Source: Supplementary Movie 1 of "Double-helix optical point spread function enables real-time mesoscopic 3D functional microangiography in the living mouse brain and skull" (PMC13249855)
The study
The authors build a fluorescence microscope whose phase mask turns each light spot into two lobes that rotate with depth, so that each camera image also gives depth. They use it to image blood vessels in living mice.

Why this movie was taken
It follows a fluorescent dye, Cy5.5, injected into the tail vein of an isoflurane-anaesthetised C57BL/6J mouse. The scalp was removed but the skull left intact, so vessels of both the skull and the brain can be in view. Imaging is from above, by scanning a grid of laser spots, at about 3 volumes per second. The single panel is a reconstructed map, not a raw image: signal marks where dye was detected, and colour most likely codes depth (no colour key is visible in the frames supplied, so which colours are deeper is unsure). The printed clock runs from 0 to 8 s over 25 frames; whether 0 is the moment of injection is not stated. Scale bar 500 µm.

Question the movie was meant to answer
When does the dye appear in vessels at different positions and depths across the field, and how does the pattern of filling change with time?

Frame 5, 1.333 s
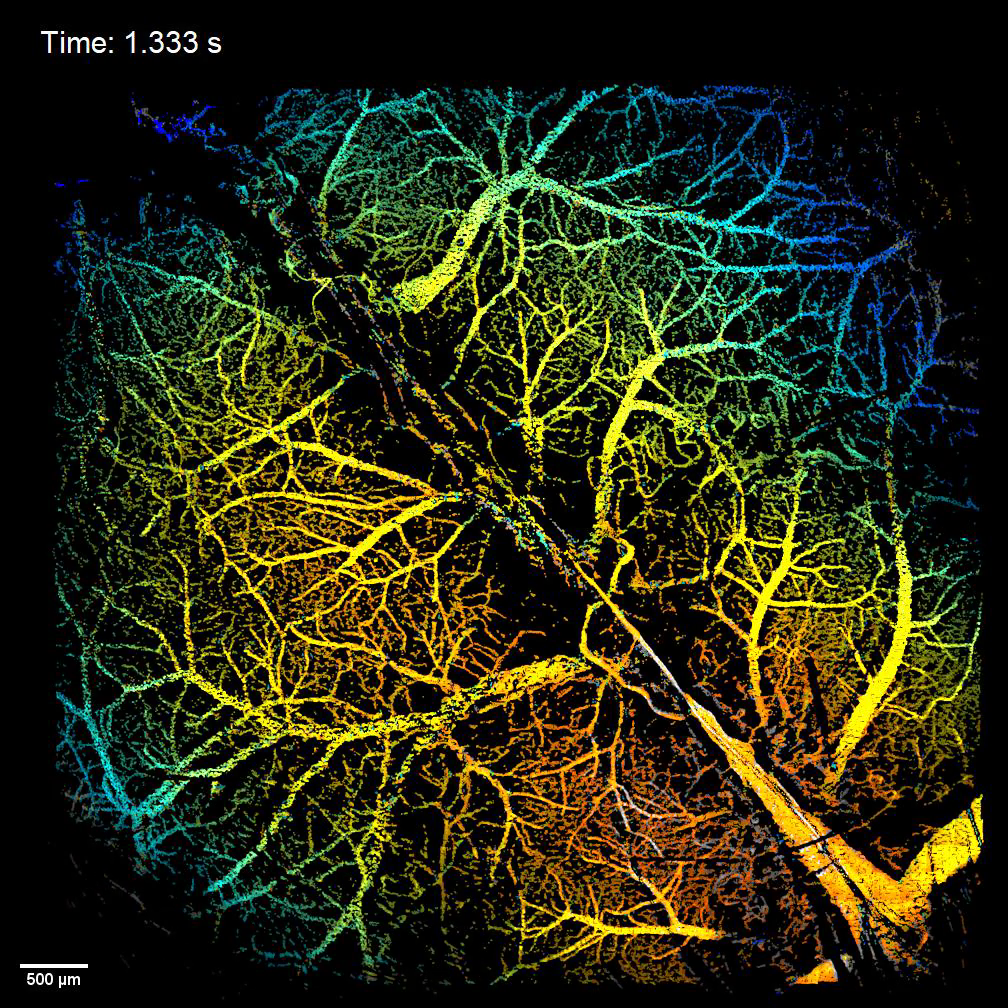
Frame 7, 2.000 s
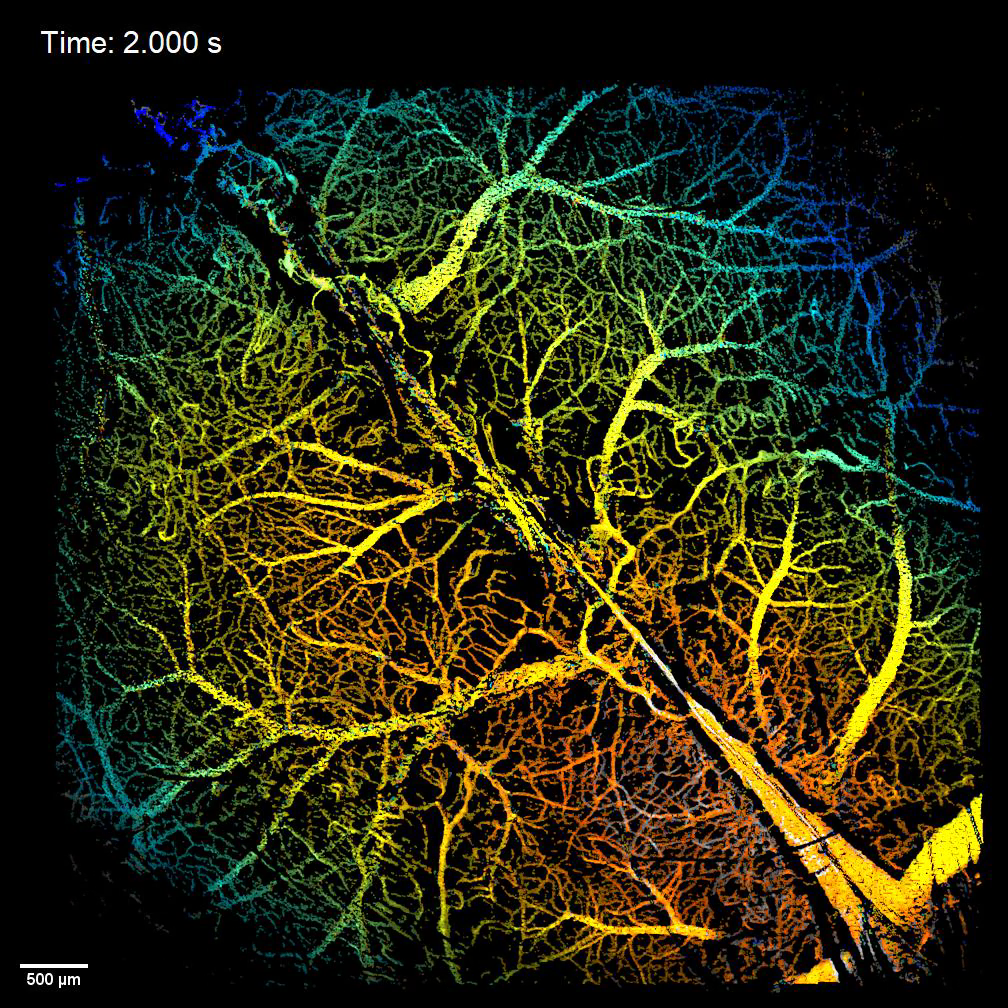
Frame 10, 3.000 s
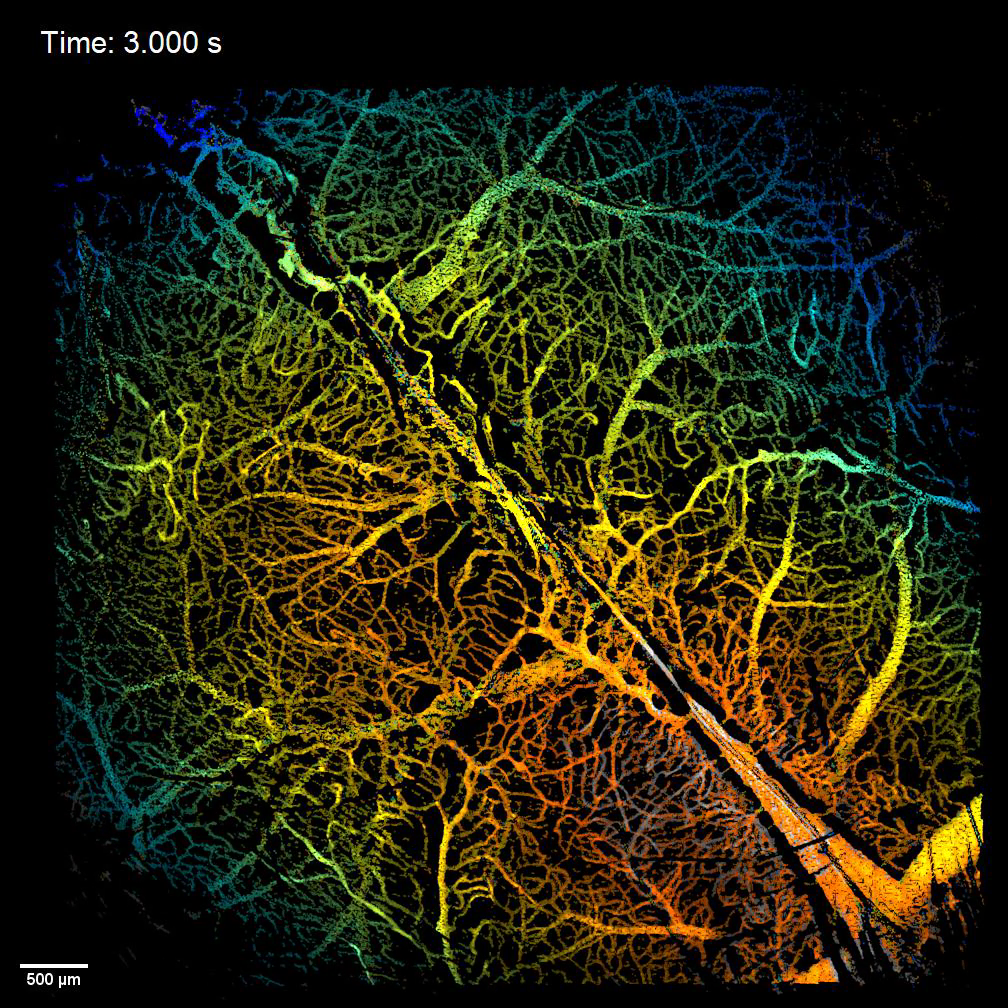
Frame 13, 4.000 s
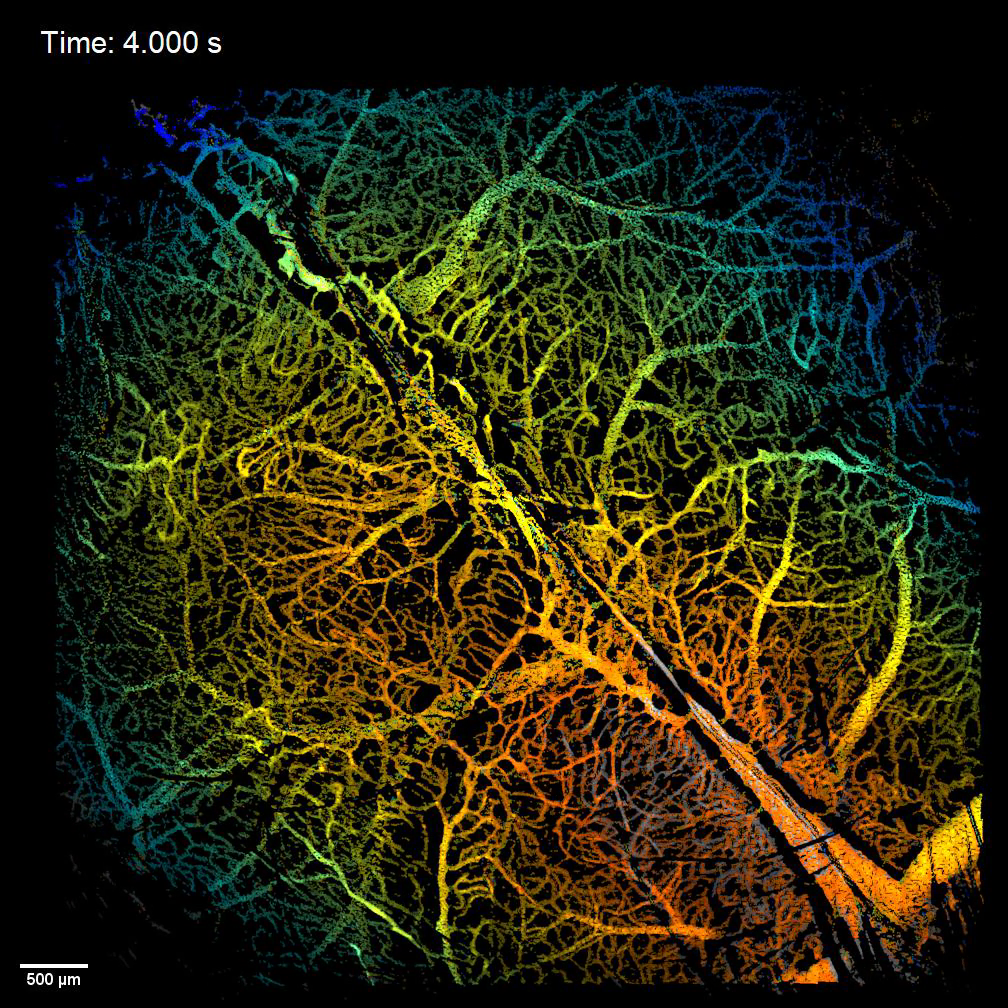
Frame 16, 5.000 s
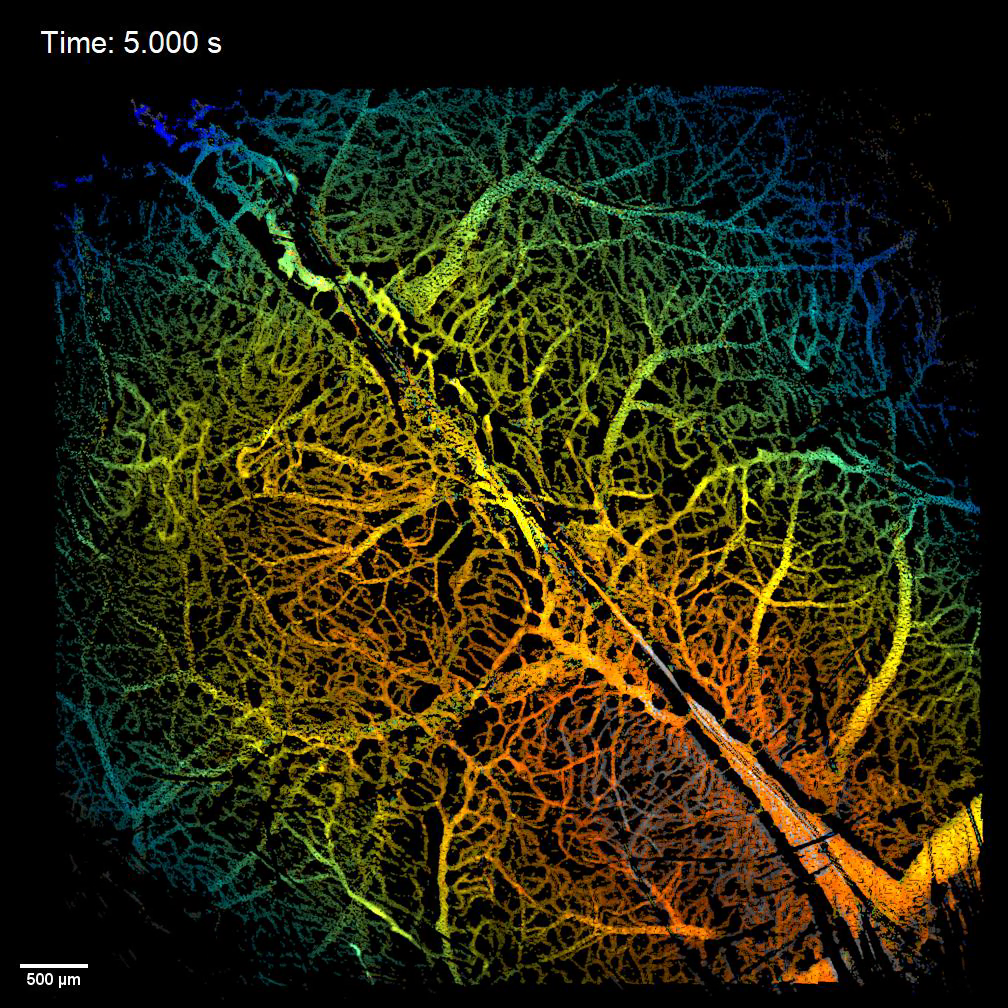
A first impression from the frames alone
Two late vessels may be a mirror-image pair extending from the midline network. Seen: each hemisphere has a long vessel that fills around 1.333-2 s, approaches the network near mid-sinus, runs outward and stays conspicuous as many pial veins dim; both gain side branches. By eye, reflecting one across the diagonal midline places it roughly on the other. The notes discuss the arcing vessel but not a partner. Inference: rough bilateral symmetry with shared late timing would suit a developmentally patterned skull or dural vein better than two unrelated slow cortical veins, whose layouts usually vary between hemispheres. The match is approximate and unmeasured.

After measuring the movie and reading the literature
Two late-filling head veins roughly mirror each other
In the one mouse that could be tested, the most prominent late-filling vessel on each side of the head lies, along its outer part, about 0.15 mm from the mirror image of the other and fills about half a second after the cortical veins, but one ordinary brain vein pair is almost as symmetric and many other late vessels fill at a similar time, so the match does not show what the vessels are.

What the claim most needs could not be tested: other mice, bone landmarks and flow direction. The one depth test available came out against a shallow skull position, though it also failed its positive control. What follows concerns one pair of vessels in one mouse.

When dye reaches the exposed skull it fills cortical arteries, then cortical veins and the sagittal sinus, then a slower set of vessels that the authors attribute largely to the skull. The first reader noticed that the most conspicuous slow vessel on each side looks like the other's mirror image.

The geometry is partly supported. From 1.6 to 2.7 mm off the midline, the left vessel lies on average 154 um from the reflected right one, or 135 um if the axis is taken from the early bright sinus. It is the best of 36 cross-hemisphere pairs, but only just: an early cortical vein pair scores 336 against 318 um two-way. Small axis errors change the answer several-fold, and 1-7% of random placements on the late map do as well. Nearer the midline the courses part: the right arc enters the midline network, while the left has a weak, later connection some 0.4-0.6 mm away at 0.3-0.7 mm lateral.

Timing agrees along the traces: half-rise is 1.41-1.42 s in both, against 0.64-0.88 s in 8 of 8 early vessels. They therefore differ from the fast cortical veins measured. But the shared time is weak evidence for a pair. About 47% of 74 other late components fill by 1.5 s, the two main components with their branches differ (1.37 and 1.58 s), and the peaks are a second apart. Lateral right signal also fades about as much as cortical veins do.

So the step from symmetry to a skull or dural origin is not shown. Late filling, also visible in the paper's time-to-peak map, is the main reason to favour calvarial veins. One correction: by the figure's axis the vessels run forward and outward, not backward. That course would suit the coronal suture, but no suture is visible, so this is conjecture.

The paper plots both vessels without comparing sides, and none of its other three movies can test the claim. Suture-adjacent calvarial vessels are already mapped in PMC8553857. If confirmed in the authors' other animals, a left-right pair with matched filling would be a modest, anatomically expected addition.

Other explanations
1. Ordinary partial left-right symmetry plus generic late timing, so that mirror position says nothing about skull or dura (about 33%). For: early cortical Lv4-Rv3 is nearly as symmetric two-way (336 against 318 um); about 47% of 74 other late components fill by 1.5 s. Against: L-R ranks first of 36 pairs and each is the dominant late component on its side.

2. Chance overlap of two unrelated late vessels (about 10%). For: up to 7% of random placements do as well; axis dependence; medial courses differ. Against: the match holds on the axis taken from the early sinus.

3. Slow cortical or bridging veins (about 6%). For: lateral R coded deeper in places. Against: half-rise later than 8 of 8 early vessels.

4. Display or reconstruction artefact (under 2%). Against: continuous vessels at fixed positions over about 20 frames, also in Fig. 2e-f; scan ghosting would not reflect about an oblique midline (inference).

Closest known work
Nearest opened: PMC8553857 (passages), 3D maps of the mouse calvarium with marrow vessels of the frontal and parietal bones near sutures. Same: suture-adjacent calvarial vessels. Differs: fixed tissue, no filling times; the passages read describe no left-right vein pair. What would be left as new: only a left-right pair of large late vessels with similar in vivo filling time, in one mouse, identity unproven.

PMC13249855 (source, opened): plots both vessels as late; does not compare sides. PMC11618084 (opened, passages): skull marrow vessels expand with age; no symmetry statement in the passages read. PMC9189679 (opened, passages): calvarial and cortical vessels through intact skull; no paired vein in the passages read. PMC11845787 (opened, passages): calvarial nerve and vessel maps including the coronal suture region; cites Tischfield 2017 (PMC5595652, not opened) on skull progenitors, dura and cerebral veins. PMC6559436 (not opened): human diploic veins. Search limited to the open collection.

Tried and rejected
Depth colour as a test of skull against brain: background-fit and local-ring comparisons gave small or opposite differences, and late ROI1 vessels, in a region where the paper marks skull vessels, gave about zero: uninformative. Alternative partners: L2 to R 585 um, L to R2 523 um, worse. Shared timing as evidence of pairing: rejected, common among other late components. Symmetry as evidence against a cortical vein: rejected, Lv4-Rv3. A first version of the null test returned only the curves plot and was rerun. The random-placement null does not correct for the pair having been chosen by eye. Comparison vessels were also chosen by hand.

